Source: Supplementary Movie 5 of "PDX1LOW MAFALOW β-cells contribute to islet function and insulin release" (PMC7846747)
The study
The authors study pancreatic islets from mice and human donors, whose insulin-releasing β-cells differ in maturity, and test how changing that mix affects the islet. In one approach, mouse β-cells carry hM4Di, an engineered receptor that lets a designer drug such as clozapine N-oxide (CNO) reduce their electrical activity.

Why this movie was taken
It is the control of a pair. The islet is from an hM4Di-/- mouse (Ins1Cre but no hM4Di), recorded in 11 mM glucose; its partner film shows an islet with the receptor. In this part of the study islets were kept in CNO for 48 h, then washed; the movie's description does not restate this. Single greyscale panel of a living isolated islet: brighter means more calcium. The indicator is not named for this movie (Fluo8 is likely). It is a fast recording; 20 Hz is given for similar films, with playback at 70 frames per second. No clock or scale bar; many frames are repeats.

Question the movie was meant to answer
In a control islet in 11 mM glucose, how does calcium behave over time, and how does its timing compare between parts of the islet?

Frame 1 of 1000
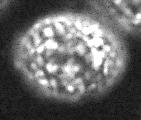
This isolated mouse islet is a ball of endocrine cells, mostly β-cells, which act as glucose sensors joined electrically through gap junctions. In β-cells generally, glucose metabolism raises ATP, closes K-ATP channels and depolarises the membrane; voltage-gated channels then admit calcium, which triggers insulin release. At 11 mM glucose, mouse β-cells typically fire in bursts, and coupling through connexin 36 spreads each burst across the islet, giving calcium oscillations or waves. Because this islet lacks hM4Di, CNO has no engineered receptor to act on, so the film should show whether that coordination is intact when no β-cells are silenced.

At the outset, calcium signal is very uneven. A contiguous group of cells on the flank facing a neighbouring piece of tissue is bright to saturation, other bright cells are scattered singly or in small clusters, and much of the core is dim. The bright group could be cells already in a calcium rise, but uneven dye loading, or damaged cells holding high calcium, would look the same in one frame. The two small dark gaps within it may be nuclei or poorly loaded cells. Whether the islet is between bursts or already active can be judged only from how each cell changes against its own baseline.

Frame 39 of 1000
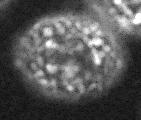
The islet is coming out of a calcium rise, so the film opened near the end of a burst. Signal drops in nearly all regions together, mostly by frame 20, then flattens by frame 39. Probably the β-cells have repolarised, their voltage-gated channels have closed, and pumps are clearing calcium into the ER and out of the cells. A fall this widely shared fits gap-junctional coupling, though it is not perfectly simultaneous: in the bright flank group, the outer cells fade first, while those on its deeper end stay saturated until about frame 14 before falling.

This answers part of the opening question: much of that group's brightness was active calcium. The few spots that stay bright there and elsewhere probably reflect heavier dye loading or persistently high calcium.

The neighbouring tissue brightens late, by frames 33–39, as the islet sits low. That argues against bleaching or lamp dimming, and suggests that it follows its own rhythm.

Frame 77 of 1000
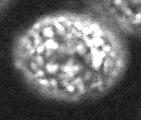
The islet ends its silent phase and fires a new burst, so the rise at the start was part of a repeating oscillation. Calcium stays low in most cells through frame 58. At frame 64 the flank group brightens first, while the far side is almost unchanged. By frame 71 cells across the islet have risen, and by 77 the flank is saturated. Flank cells reach half of their rise near frame 65 and far-side cells near 67. This order suggests that depolarisation starts at or near the flank and spreads through gap junctions, opening voltage-gated calcium channels in cell after cell. Dimmer, unsaturated flank cells lead by the same two frames, so heavy dye loading is unlikely to explain the order, but one rise cannot show whether the flank always leads.

Two cells act differently. One small cell just below the flank group lights up by frame 45, fades by 64 and stays dim during the burst. A cell inward of the flank also flashes near 45 and then rises again during the burst. The small cell may be an α- or δ-cell, or a poorly coupled β-cell. The neighbouring tissue dims before the islet rises, which supports its separate rhythm.

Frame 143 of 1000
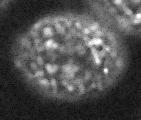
The islet ends its second burst and returns to a silent phase, so this control repeats a whole-islet oscillation. Calcium has already dropped in most cells by frame 88, nears baseline by 110 and then stays low, probably because the coupled β-cells repolarise together and pumps clear the calcium. As in the first fall, the deeper end of the flank group stays saturated after its outer cells fade. That recurrence suggests a stable local difference, in burst duration or clearance, though heavy dye loading could also prolong saturation.

The small cell below the flank group fires again, bright at 99, fading through 110 and bright again at 143, while the β-cell network is falling or silent. This strengthens the case that it is poorly coupled or not a β-cell. A cell just inward of the flank also lights up briefly at 132.

The neighbouring tissue again peaks after the islet, around 110–121. This repeated lag weakens my earlier reading of an independent rhythm; a delayed link or similar periods are both possible.

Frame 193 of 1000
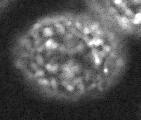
The islet fires a third burst and is silent again by the end. Far-side calcium rises about 80 frames after the previous rise, so the oscillation is fairly regular. Calcium jumps across the whole islet between 143 and 151, with the flank ahead by only a frame or so: flank cells are half-risen near 146 and far-side cells near 147. That small lead agrees with the second burst and with fast gap-junctional spread. Calcium stays high through 160, then falls almost everywhere by 176, probably as coupled β-cells repolarise. The flank group's deeper end again fades last, so that difference is stable.

The neighbouring tissue stays low through the burst and brightens by 193, repeating a similar lag for the third time. This favours timing linked to the islet, or a closely matched period, over an unrelated rhythm.

The small cell is still lit at 151, fades by 176 and is bright again by 185. Its flashes recur faster than the bursts and may overlap them, pointing to its own rhythm rather than strict alternation with the β-cells.

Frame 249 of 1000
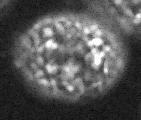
The islet fires a fourth burst and is partway into repolarisation by the end. Calcium stays low through frame 220, then is high on both sides of the islet by 230, about 77 frames after the previous rise and close to the earlier spacing. So the islet keeps a steady rhythm, as expected if coupled β-cells share one cycle of depolarisation. The flank leads again: at 223 its cells have clearly risen while the far side is only beginning to, a lead of one to two frames.

The decline is slower: calcium is still high at 240, and by 249 most cells have dimmed but not reached baseline. Channel closure and pump clearance probably set this tail. The flank group's deeper end again stays saturated longest.

The neighbouring tissue fades after 202 and stays low through the burst, so its phase relation holds, though cause remains untested.

The small cell fades by 202, is hardly visible at 212–221, and is bright again by 249, as the burst declines. An elongated signal beside it may be a process or an adjacent cell.

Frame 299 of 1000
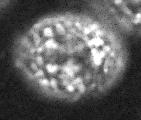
The islet completes its fourth repolarisation, rests, and begins a fifth burst. Most cells approach baseline by frame 266, with the flank group's deeper end again fading last, by about 274. Calcium stays low through 295. By 299 it is rising on both sides of the islet, about 75 frames after the fourth rise and not yet at its peak on the far side. The rhythm therefore holds, as expected if coupled β-cells share one burst cycle. This onset is the most nearly simultaneous so far, with flank and far side reaching half-rise within about a frame of each other, so it names no clear leader.

The neighbouring tissue brightens from about 265, stays bright at 274 and fades as the islet fires, a fourth repeat of a similar lag. This makes chance alignment less likely, but a matched period is still possible.

The small cell dims at 266, stays bright from 274 to 291, and is weaker at 299, consistent with its faster rhythm. The elongated signal beside it behaves differently: it is visible at 249 and 299 but not while the small cell shines alone. It is probably an adjacent β-cell following the islet, rather than a process of the small cell.

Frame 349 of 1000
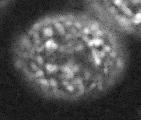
The islet completes its fifth burst and returns to rest. Far-side and central calcium climbs a little further from frame 299 to about 307, but both sides had started together, so this late climb shows calcium building within active cells more than a wave crossing the islet. Far-side calcium then sags near 313 and briefly lifts at 317 before the final fall, which stretches this burst to about 23 frames above half-height there, against 19 for the three before it.

Most cells begin to fade between 316 and 324 and are near baseline by 332–341, probably as coupled β-cells repolarise and pumps clear calcium. The flank group's deeper end stays saturated at 324, again fading last. A dimmer cell on its inner border dips and then rises afresh near 325 while the far side falls, so some late calcium there is new entry rather than slow clearance.

The small cell flashes at 332 and dims by 341, after the elongated signal beside it has faded with the islet. This supports two separate cells. The neighbouring tissue brightens by 349, about 50 frames after the islet's rise, slightly later than the 40 or so seen before.

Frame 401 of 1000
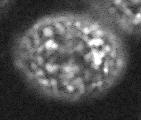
The islet rests, fires a sixth burst and is partly repolarised by the end. Calcium stays low in most cells through frame 366, then is high on both sides by 375, about 75 frames after the fifth rise. The rhythm stays fairly regular, as expected of β-cells coupled into one burst cycle. The start is visible: at 371 the flank, including its dimmer edge cells, has brightened while the far side is still at rest, a lead of about two frames that fits gap-junctional spread from that flank. A cell inward of the flank is also lit by then.

The fall is staggered too. Far-side and central cells are already dimming at 392 while the flank group stays saturated; by 401 its outer cells have faded but its deeper end has not. The cell on its inner border rises a second time near 399, so β-cells there probably stay active longer, rather than only clearing calcium more slowly.

The elongated cell brightens with the islet at 375 and has faded by 401, leaving the small cell shining alone, further support for two cells, although this time the small cell lit as the burst began. The neighbouring tissue stays bright through 366 and dims as the islet fires.

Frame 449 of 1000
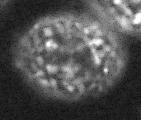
The islet finishes its sixth repolarisation and stays silent almost to the end, with no full seventh burst by frame 449. That is about 75 frames after the sixth rise and within the earlier spacing, so the burst is due rather than clearly late. The flank group's deeper end loses its broad saturation by 409, then sinks slowly through 449. The quick part is probably voltage-gated calcium channels closing, and the slow tail pumps clearing what remains. The cores still bright at rest probably reflect heavier dye loading or persistently high calcium.

The neighbouring tissue stays low through 433, begins to brighten at 441 and is clearly bright at 449, nearly 70 frames after the islet's rise. Its earlier rises came about 40, then 50, frames after the islet's. This growing delay favours a separate rhythm of similar or slightly longer period over a fixed delayed link.

The small cell fades by 409, is silent from 417 to 441 and lights again from 447, ahead of most β-cells. Because the islet's next burst is due, this flash may accompany it, and is weaker evidence of independence than the flashes in mid-rest.

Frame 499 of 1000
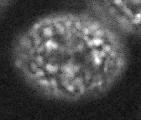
The islet fires its seventh burst and returns to rest. Calcium is high on both sides by frame 457, about 79 frames after the sixth rise, so the cycle runs slightly long but remains fairly regular. The coordinated rhythm persists, as expected if the β-cells stay coupled. At 451 the flank has begun to brighten while the far side is at rest, again a lead of one to two frames. By 474 far-side and central cells have largely dimmed while the flank group's deeper end stays saturated, narrowing through 482–491, so the same local delay recurs.

The neighbouring tissue had already brightened before the islet, is still bright at 457 as the islet peaks, and fades from 466. This overlap supports a drifting phase and a separate rhythm.

The small cell is lit from just before the burst and through it, fades by 482 and is gone by 491, so its activity can coincide with β-cell firing. Below it, the outer part of a thin signal near the islet edge barely responds to the burst and brightens around 483–499, as the β-cells fall silent. It had brightened close to earlier bursts, so this cell has slipped out of phase and may be poorly coupled or not a β-cell.

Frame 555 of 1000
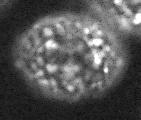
The islet fires its eighth burst, with its leading cells plain to see. Calcium stays low through frame 518; by 527 the flank group is brightening along its length while far-side cells remain near rest, and by 536 the whole islet is high. The flank's lead is only one to two frames, as in most earlier bursts, so a recurring start point on that flank, spreading through gap junctions, is likely. Its dimmer, unsaturated cells lead as well, so heavy dye loading is a weak alternative. Far-side cells dim from 546 and most have fallen by 555, while the flank's deeper end again fades last. A cell on its inner border rises a second time at 547 as the far side falls. Rising first and falling last suggests a longer active phase, which slow clearance alone would not explain.

The neighbouring tissue stays low until about 545 and brightens strongly by 555, about 104 frames after its last rise, while the islet keeps to about 75–80. This favours a separate, now slower rhythm.

The small cell lights before the burst, at 513–518, and remains bright at 555 after its elongated neighbour has faded.

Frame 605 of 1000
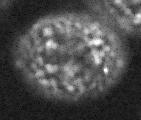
The islet finishes its eighth repolarisation and rests until the very end, with no full ninth burst by frame 605. That is about 76 frames after the eighth rise, still within the earlier spacing, so the next burst is due rather than missed. Most β-cells change little after 563. The flank group's deeper end is still saturated at 555–563, drops clearly by 572–580 and drifts down slowly through 605, repeating its late fall. The slow part is probably pumps clearing residual calcium; the cores that stay bright probably reflect dye loading or persistently high calcium.

The neighbouring tissue, which brightened as the islet's burst was ending, stays bright at 563, falls by 572 and mostly levels by 580. The islet rests on without a matching rise, so activity there does not simply spread to the β-cells.

The small cell stays continuously bright through the whole silent phase, rather than flashing on and off as it did in earlier rests. Its calcium can therefore stay high for a full islet cycle, so it has no fixed rhythm, and it is not being driven by the β-cell bursts.

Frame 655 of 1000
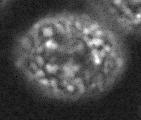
The islet fires its ninth burst and returns to rest, confirming that the burst was due rather than missed. Calcium is low in most cells at frame 605 and high on both sides by 613, about 79 frames after the eighth rise, so the shared β-cell rhythm holds. The flank is half-risen near 606 and the far side near 608, the familiar two-frame lead.

The fall is graded: far-side cells start dimming by 622 and are largely down by 630, while the flank group's deeper end stays saturated, narrowing only at 638–655. A dimmer cell on its inner border rises a second time near 625 while far-side cells fall, so a longer active phase there is more likely than slower clearance alone.

The neighbouring tissue stays low throughout, about 100 frames after its last rise, so this burst evokes no visible response there.

The small cell is lit before and during the burst and fades from 638, overlapping with the β-cells. The thin signal below it, near the islet edge, brightens during this burst, its outer part a few frames after the β-cells, so that cell can also fire with the islet.

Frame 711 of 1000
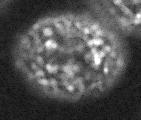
The islet fires its tenth burst, about 75 frames after the ninth, so the coupled β-cells keep their rhythm. Calcium stays low through frame 678. At 681 the flank group has brightened while the far side is near rest; by 683 the whole islet is rising, and some far-side and upper-edge cells brighten further by 692. This staggered recruitment, with a lead of one to two frames, fits fast gap-junctional spread from the flank. Most cells have dimmed by 702 and are near baseline at 711, while the flank's deeper end again fades last.

The neighbouring tissue brightens from about 687, almost alongside the islet, and fades by 711. It last rose about 140 frames earlier, and its former lag of roughly 40–50 frames has gone, which strongly favours a separate, slowing rhythm.

The small cell is silent as the burst begins and its elongated neighbour lights, joins only from about 689, and is still bright at 702 and 711 as the β-cells repolarise. The outer end of the thin edge signal does the reverse: it brightens from about 675, before the flank, and stays bright through the burst. So it probably includes a cell with its own activity rather than only coupled β-cells.

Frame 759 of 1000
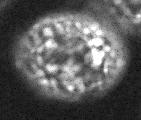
The islet finishes its tenth repolarisation, rests, and fires an eleventh burst, about 76 frames after the tenth. The burst cycle of its coupled β-cells is therefore still intact. The flank group's deeper end settles by frame 727 and calcium changes little in most cells through 751. The flank then brightens at 755 and is saturated at 757 while the far side is still near rest; by 759 far-side and upper-edge cells are part-way up. The lead of about three frames is wider than in most earlier bursts, and it makes the direction clear: depolarisation starts at the flank and probably crosses the islet through gap junctions.

The small cell fades by 727, is silent at 735–743 and lights again by 751, just before the burst. The outer end of the thin edge signal brightens at about the same time, while most β-cells are still at rest, so it again appears to include a second cell with its own activity. The elongated cell lights only with the burst, as before.

The neighbouring tissue shows no clear new peak and is slightly dimmer as the islet fires, again unlike the previous burst.

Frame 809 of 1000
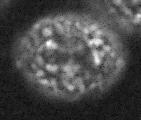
The islet completes its eleventh burst and returns to rest. Calcium was still building at frame 759: by 767 far-side and central cells are brighter, and a cell just inward of the flank group has joined, while the flank was already saturated. The sequence continues the staggered recruitment from the flank, consistent with depolarisation spreading through gap junctions, although saturation could hide further rise there.

Most cells dim together by 776 and are near baseline by 784, probably as coupled β-cells repolarise. The flank group's deeper end is still broadly saturated at 776, narrows sharply by 784, then fades slowly through 809 as pumps probably clear residual calcium.

The small cell stays bright through 776, outlasting the burst's peak, and is lost by 801. The thin edge signal strengthens at 767 and fades by 784, so much of it follows the burst despite its early start. The neighbouring tissue shows no clear peak.

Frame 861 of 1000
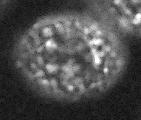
The islet fires its twelfth burst and has mostly repolarised by the end. Calcium stays low through frame 825, then is high on both sides by 835, about 71 frames after the eleventh rise, the shortest interval so far, so the coupled β-cells keep their shared rhythm with a little variation. The flank leads: it is saturated at 829 while the far side is just starting, two frames behind. Many cells dim from 844 and are much lower by 852, while the flank group's deeper end stays broadly saturated at 844 and narrows through 861. A cell on its inner border dips at 841 and rises afresh near 850 as the far side falls, so part of this late signal is probably new calcium entry.

Another cell, further inward, lights alone at 815–819 and has faded by 826, with no spread to its neighbours, so an isolated calcium rise need not start a burst. The small cell is also active beforehand, from 815, and outlasts its elongated neighbour.

The neighbouring tissue brightens from about 843. Its last three clear rises accompanied or followed every second islet burst by 4 to 18 frames. A loose two-to-one link is therefore possible, although three events could match by chance.

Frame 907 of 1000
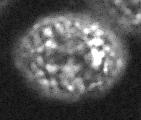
The islet finishes its twelfth repolarisation, rests, and fires a thirteenth burst, about 77 frames after the twelfth measured on the far side, and its starting point is unusually clear. Calcium stays low in most cells through frame 892. From 895 to 899 the flank group's deeper end and the cell on its inner border brighten, along with the elongated cell, while the rest of the flank and the far side remain near rest. The rest of the flank joins at about 903–905 and the far side at about 907. Earlier bursts began along the whole flank and crossed in one to three frames; here the deeper end leads by almost ten. Depolarisation probably lingers there until enough coupled neighbours reach threshold, then spreads through gap junctions. The equally bright resting cells higher in the flank do not rise at 899, so heavy dye loading alone is a weak explanation for the lead.

The small cell fades by 876–884 and lights again at 889–892, just before the burst. It has often done so lately, but its earlier flashes during silent phases show that its firing alone does not start a burst. The neighbouring tissue gradually dims and is low as the islet fires.

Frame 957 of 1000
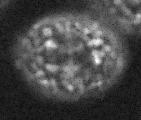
The islet completes its thirteenth burst and returns to rest. Calcium was still building at frame 907: by 915 far-side, central and upper-edge cells are brighter, while the deeper end of the flank group was already saturated. The sequence from 899 to 915 therefore runs from that end to the rest of the islet, as expected if depolarisation spreads through gap junctions.

The fall starts elsewhere. Most cells, including the outer flank, dim by 924 and are near baseline by 932, probably as coupled β-cells repolarise. The deeper end is still saturated at 924, narrows sharply by 932, then fades slowly through 957. Within this one burst it rises first and falls last, supporting a longer active phase there.

The small cell dims by 924 and is lost by 940, this time falling nearly with the β-cells. The far end of the thin edge signal brightens by 957 during rest, again suggesting a second cell. The neighbouring tissue shows no clear rise, which fits the possible two-to-one pattern without proving it.

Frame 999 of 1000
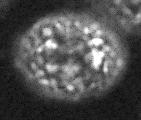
The islet fires its fourteenth burst, about 74 frames after the thirteenth on the far side, and again the deeper end of the flank group starts it. That end brightens at frame 977 while the far side and upper edge remain near rest, three frames behind; by 985 the whole islet is high. At 999 most other cells are dimming while the deeper end stays saturated. Across the film, then, coupled β-cells keep a regular, islet-wide rhythm. One flank leads nearly every rise, its deeper end most clearly in the last two, and that end stays active longest. Saturation hides the brightest cells' true peaks, and what silencing changes requires the partner film.

The small cell lights at 961–964, before the burst. The far end of the thin edge signal, bright at 957–964, fades before the burst and responds only weakly to it, favouring a second, separately active cell. The neighbouring tissue stays low through 999 instead of rising, which weakens the two-to-one idea, though the film ends before a late rise could be excluded.

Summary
The islet's β-cells work as a coupled network that oscillates together. In β-cells generally, glucose metabolism closes K-ATP channels, and the depolarisation opens voltage-gated calcium channels, triggering insulin release; connexin 36 gap junctions share the depolarisation. Here calcium rises and falls across the islet fourteen times. The film opens as the first burst ends (frames 1–20), and far-side cells are half-risen in later bursts near 67, 147, 224, 299, 374, 453, 529, 608, 683, 759, 830, 907 and 981. The spacing is 76 frames, varying only from 71 to 80. Far-side calcium stays above half-height for about 16–20 frames, 23 in the fifth burst. The burst size holds to the end while the resting level drifts down, perhaps by bleaching. The flank facing the neighbouring tissue leads nearly every rise, and its deeper end falls last, staying up for about 23–31 frames.

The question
The movie answers the first part clearly: in 11 mM glucose, calcium in this control islet oscillates regularly, with no missed burst. It also answers the timing part. Regions fire together in each cycle: after slow drift is removed, the typical correlation between small patches is about 0.94. In the partner film, of an islet with the receptor, the same measure is about 0.17, so the tight coordination is not simply a product of the measure; still, these are only one islet each. Within each burst the regions are not quite simultaneous. The flank, including its unsaturated cells, is ahead of the far side by one to three frames in most bursts, with almost no lead in the fifth (299). In the thirteenth, the deeper end leads by nearly ten frames (895–907), and in the fourteenth by three. Before that the flank mostly rises as one. Repeated frames prevent secure conversion to seconds.

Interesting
First, the same region tends to start bursts and stay active longest. In whole-islet imaging elsewhere, leader cells lie at the periphery, repolarise first and change place as the wave axis rotates (PMC11820133); here the lead stays on one flank for thirteen rises, and that flank's deeper end falls last. A dimmer, unsaturated cell on its inner border rises a second time, usually 16–25 frames after the first, as the far side falls, so prolonged activity is more likely than slow clearance. The region could hold more excitable or metabolically active β-cells. I am confident of the lead, less of its cause. Unsaturated ratiometric imaging, followed by silencing these cells versus random ones, would test it.

Second, a small cell below the flank group has its own activity, which changes with time. Until about frame 340 it flashes faster than the islet and often goes dim during bursts; from about 370 it mostly fires once per burst, usually just before it, and once stays lit for a whole cycle (513–640). The outer end of a thin edge signal also drifts in and out of phase. They may be α-cells, δ-cells or poorly coupled β-cells. I am confident that neither simply follows the β-cells, not of identity; the small cell's later alignment could be weak coupling or paracrine influence. Staining the same islet for glucagon, somatostatin and insulin, plus dye-transfer tests of coupling, would help.

Third, the interval between the neighbouring tissue's calcium rises lengthens from about 78 frames to 94, 104, 140 and 156, while the islet stays near 76. It may be a separate oscillator losing synchrony or responsiveness. I am sure of the slowing, but not of any link. Longer recordings with and without physical separation would test it.

